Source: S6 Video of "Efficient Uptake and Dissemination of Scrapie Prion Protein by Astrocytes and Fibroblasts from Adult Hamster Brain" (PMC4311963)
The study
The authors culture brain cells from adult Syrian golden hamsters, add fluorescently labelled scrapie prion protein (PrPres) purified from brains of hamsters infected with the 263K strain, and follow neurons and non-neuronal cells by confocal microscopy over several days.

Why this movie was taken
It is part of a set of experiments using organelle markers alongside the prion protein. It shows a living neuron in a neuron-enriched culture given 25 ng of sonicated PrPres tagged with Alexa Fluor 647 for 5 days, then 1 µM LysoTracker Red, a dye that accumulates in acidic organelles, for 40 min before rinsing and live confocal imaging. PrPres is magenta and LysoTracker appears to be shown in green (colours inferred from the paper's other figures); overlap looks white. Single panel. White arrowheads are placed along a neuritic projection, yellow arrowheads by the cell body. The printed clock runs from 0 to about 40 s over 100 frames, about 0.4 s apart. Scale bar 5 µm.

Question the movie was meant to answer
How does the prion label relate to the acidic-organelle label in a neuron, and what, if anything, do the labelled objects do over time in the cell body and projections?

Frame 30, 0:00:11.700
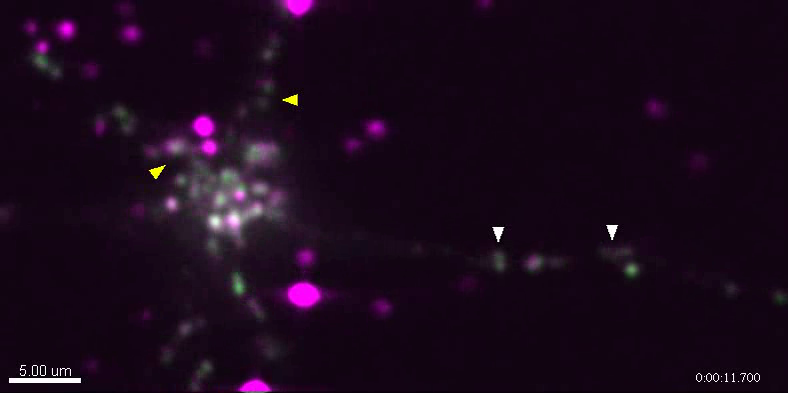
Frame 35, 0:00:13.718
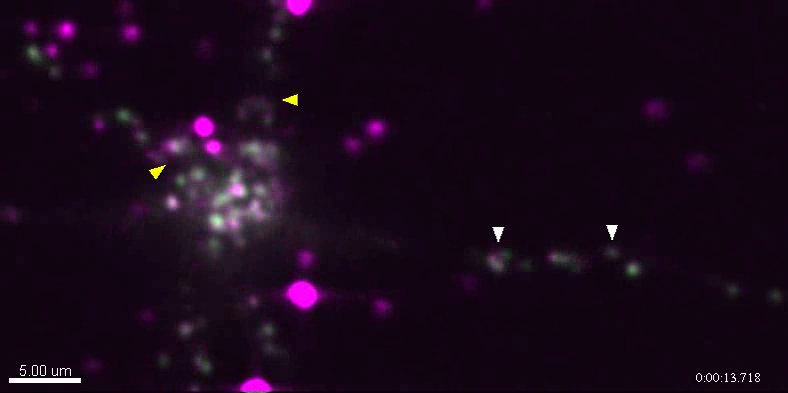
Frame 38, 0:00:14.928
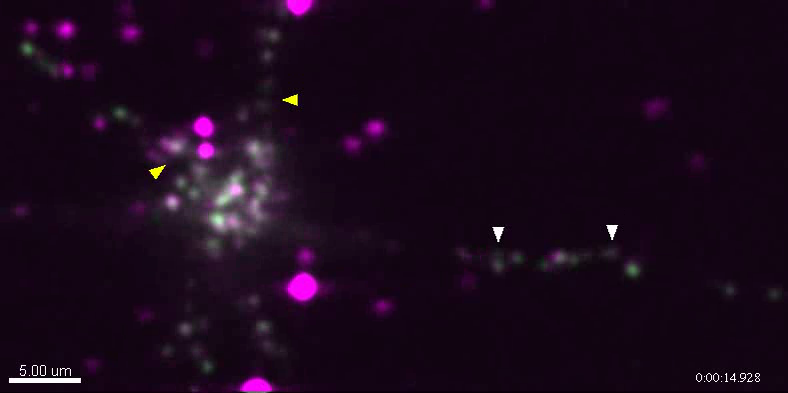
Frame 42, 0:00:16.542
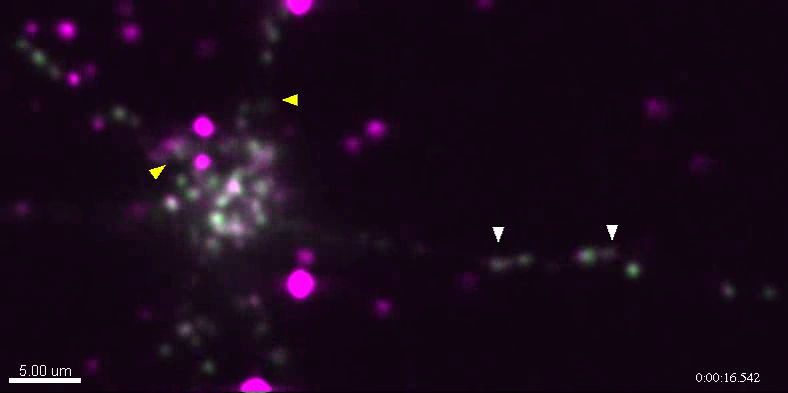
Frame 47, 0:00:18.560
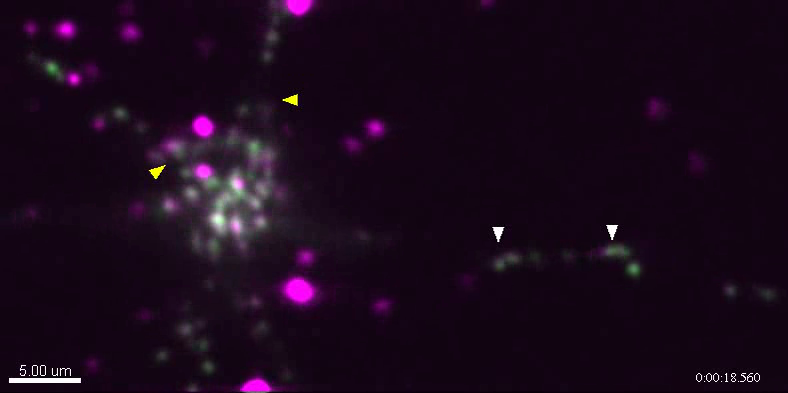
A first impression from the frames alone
A bright PrPres spot without evident LysoTracker starts moving, pauses, reverses and leaves the field. Seen: the spot sits still for about 12 s, moves about 3 µm toward the soma, rests about 10 s, then goes back past its starting point and exits outward in runs near 1.2 µm/s. It keeps a compact shape and no clear LysoTracker signal. The static PrPres-only spots next to it show that this is not stage drift. Known: runs, pauses and reversals at this speed fit microtubule transport. Inference: some prion cargo is transported in weakly acidic or non-acidic carriers, five days after exposure. It could also be a surface aggregate coupled to transport. Brightness and lack of LysoTracker therefore do not identify extracellular debris.

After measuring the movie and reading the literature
One prion particle moves with little acid-organelle dye
In one movie of one neuron, a single bright prion particle sat still, ran 3 µm towards the cell body, rested, and ran back out of view with little or no acid-organelle dye on it, although the paper's caption says virtually all prion-carrying vesicles there were acidic.

This rests on one particle in one movie. Whether it is inside a cell, driven by microtubule motors, or in a non-acidic compartment could not be tested.

Seen: beside the neuron's upper-left process, a bright PrPres spot rested 12 s, ran inward at about 1.6 µm/s for a net 3.2 µm, rested 10 s, then went outward at about 1 µm/s with a partial pause, passed its start and left the field near frame 84. The last run is almost straight. Static neighbours exclude drift.

Its LysoTracker signal was low: 4-6 grey levels above surround, against 36 for detected right-neurite organelles. Low green during rests excludes delayed channel capture. Against a complete lack of dye, the excess in rest 2 and on exit was above all five static PrPres-only controls (1.4-4.6), and the organelle control omitted dim ones. A trace of dye, or compression crosstalk, remains possible.

Acidic organelles nearby moved independently. The spot's path lay up to 0.9 µm beside the acidic-organelle band despite good channel registration, so it might be at the neurite's edge, on its surface, or in an adjoining process. The DIC panel does not settle this.

I favour a motor-driven carrier with little acidity at about even odds. The run speed is within the paper's range for PrPres, although that range is from non-neuronal cells. A dye-poor lysosome is the main rival. Surface movement is less likely because extracellular vesicles on neurites reach 0.41 µm/s, yet this spot's average including rests, about 0.28 µm/s, falls within that range, so speed alone does not exclude it.

No other movie repeats the full finding. S4 shows one PrPres particle pausing and reversing, without an acid marker. The moving bright particle measured in S5 carried dextran, which counts against generality. A second bright object over the soma was uninformative.

The source caption calls PrPres vesicles here 'virtually all positive for LT'; Fig 10 P-S shows the same cell as a still, and neither describes this mover. The nearest opened work, PMC8694590, already shows mutant PrP moving fast in early, recycling and late endosomal carriers in axons with little LysoTracker. What remains is a modest new example with added PrPres. Surface quenching with Rab5, Rab7 and LAMP1 markers would decide it.

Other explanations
1. Dye-poor lysosome/late endosome (aggregate-filled, leaky, or dim below the display scale): about 27%. For: residual 4-6 grey levels, dim organelles excluded from the positive control, caption says virtually all vesicles were LT-positive. Against: residue is only slightly above PrPres-only static spots.
2. Extracellular aggregate coupled to the surface or cytoskeleton: about 15%. For: off-band path; many PrPres-only spots lie static outside neurites; PMC8275823 shows vesicles moving both ways with stops on neurite surfaces with PrP involvement. Its speeds are 0.011-0.412 µm/s. Against: the runs here are 1.0-1.6 µm/s. Caution: that comparison is not like for like; including rests, this spot's average is about 9.4 µm in 33 s, or 0.28 µm/s, inside that range, and that study sampled less often.
3. Non-PrP fluorescence/free dye in the 647 channel: about 5%, untestable.
4. Drift, splice, loose debris, or hitchhiking on a nearby LysoTracker organelle: about 3% together. Against: static neighbours, straight reversing track, nearby organelles moving independently.

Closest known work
Nearest opened: PMC8694590 (passages): mutant PrP-PG14 vesicles in hippocampal axons move both ways at 0.5-4 µm/s, co-travel with Rab5, Rab11, Rab7 and LAMP1, and LysoTracker was 'not readily observed' in those axons; aggregates are nearly stationary. Same: fast PrP transport need not be LysoTracker-bright. Differs: expressed mutant PrP, not added PrPres.
PMC4311963 (source, passages): same motion, attributed to LysoTracker-positive vesicles; the exception is not described.
PMC4746738 (passages): PrPSc frequent with Lamp1 in astrocytes but not neurons of primary cultures, and in astrocyte connections with Lamp1, EEA1 or Vamp3; fixed cells, no transport.
PMC8275823 (passages): extracellular astrocyte vesicles move on neurites, maximum 0.412 µm/s.
PMC4789229 (passages): amyloid fibrils transported both ways in axons, part overlapping Rab7/Lamp1 and not EEA1/Rab5; not prions.
PMC6095914: abstract only. PMC6724823: not available, so untested.
Left as new: one filmed example of added PrPres reversing at motor-like speed with little LysoTracker, in a movie described as virtually all positive.

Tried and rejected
Rejected: stage drift; repeated or spliced frames; co-travel with a LysoTracker organelle; channel lag (green also low at rest); misregistration (<0.15 px).
Failed or inconclusive: script error; first soma-spot track flipped between positions and was discarded; re-track shifts about 1.5 µm f30-f55 with green 40 against surround 35, uninformative. S5 measured moving particle had green 57-89 while moving, so dextran-positive.
Not runnable: surface quenching, pH or compartment markers, motor inhibition, raw 16-bit channels.

